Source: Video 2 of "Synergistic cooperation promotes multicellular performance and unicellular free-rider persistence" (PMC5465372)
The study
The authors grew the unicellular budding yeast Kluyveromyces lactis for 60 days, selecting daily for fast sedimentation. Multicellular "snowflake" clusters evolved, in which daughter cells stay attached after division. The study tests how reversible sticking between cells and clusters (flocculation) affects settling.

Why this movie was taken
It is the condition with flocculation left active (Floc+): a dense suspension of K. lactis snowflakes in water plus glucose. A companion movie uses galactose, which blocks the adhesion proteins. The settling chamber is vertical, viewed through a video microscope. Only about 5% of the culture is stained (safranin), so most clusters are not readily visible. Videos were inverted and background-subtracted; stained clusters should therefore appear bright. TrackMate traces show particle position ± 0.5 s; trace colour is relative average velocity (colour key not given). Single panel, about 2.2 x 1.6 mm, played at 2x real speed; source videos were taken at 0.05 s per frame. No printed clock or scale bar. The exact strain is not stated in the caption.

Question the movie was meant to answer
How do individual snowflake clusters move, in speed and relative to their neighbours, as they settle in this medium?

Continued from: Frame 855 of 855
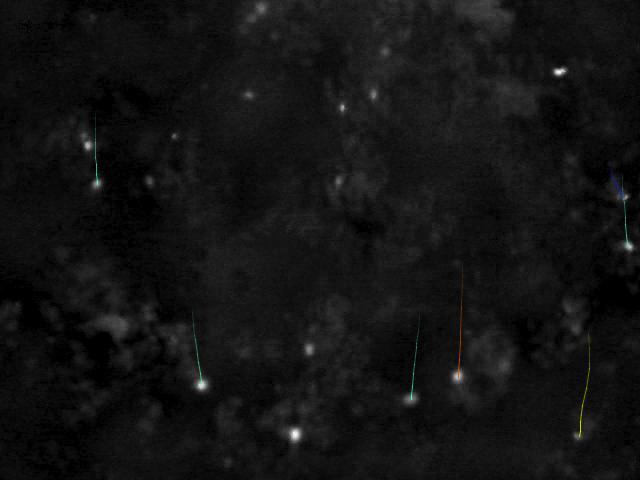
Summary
Daughter cells that stay attached build each snowflake, and active adhesins can probably bind snowflakes into flocs. Gravity pulls these bodies down while the water they displace and drag steers their neighbours. Times assume 0.05 s per frame.

At about 1–3 s (frames 17–55) a small convoy sank along nearly parallel paths at 500–600 µm/s; a faint straggler left alone slowed to about 200. Sparse, mostly unstained clumps followed at about 8–9 s (frames 167–185), with large and small bodies often keeping similar pace. From about 15 s (frame 291), denser pulses brought fast clusters past slow ones. By 20 s (frame 397) stream members fell about 900 µm in 0.9 s, while the brightest cluster beside them fell only about 280 µm. Sparser water at 25 s held slower clusters. Further pulses shifted across the field at 30–35 s, and fast flank lanes with inward-slanting followers were clear near 37 s (frames 735–743). The last pulse, about 40–43 s, carried a close trio at roughly 1,200 µm/s. Settling remained uneven at the end.

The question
Largely answered for motion, only partly for mechanism. Snowflakes do not settle at one speed or as one rigid network: stained clusters ranged from about 120 to 1,200 µm/s, typically about 700, with overtaking, changing gaps and sideways drift (frames 291, 397, 609, 743, 855). Some neighbours did move as units, notably four bodies between frames 317 and 361, and the close groups in frames 801 and 855, as expected of flocs. Yet separate clusters also shared speed, and clusters as close as 65 µm came apart.

In the companion galactose movie, stained clusters measured the same way sank at a median of about 250 µm/s, and none exceeded about 500. Active adhesion therefore goes with settling nearly three times faster, although these are single runs whose density and start time may differ. Close pairs often kept their spacing there too, though few could be measured, so persistent spacing alone is weak evidence of a bond. Whether adhesion speeds settling through floc size or by building dense masses that drag water down is not resolved, because most clusters are unstained and depth is unknown. Frame timing jitters by about a fifth, so speeds over a few frames are approximate.

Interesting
First, snowflakes slanted toward the paths of fast columns and slowed or drifted outward as dense masses approached; one fell to about 120 µm/s before drifting back (frames 609, 701, 743). Sinking groups may drive displacement and refilling currents. I am fairly confident of flow, less so of its pattern. Neutrally buoyant beads and dilution would test this.

Second, some clusters were faster within crowds, while the brightest, probably well-focused one was slow outside them (frame 397). Poorly sedimenting cells might hitch-hike in wakes or flocs, weakening selection on their own size. This movie cannot show that, but in other work unicellular K. lactis attach to snowflakes and persist longer when settling at high density [PMC13630254]. Settling differently stained large and small strains together and separately, with flocculation blocked, would separate wake from attachment.

Third, granular masses about 0.4 mm wide stayed coherent (frames 609, 771), and a stained cluster alongside the later one fell behind. Flocs may therefore survive flow without capturing every neighbour, or the cluster may have lain at another depth. I have moderate confidence in coherence, low in failed capture. Three-dimensional imaging of fully stained, two-label cultures, adding galactose during settling, could distinguish these.

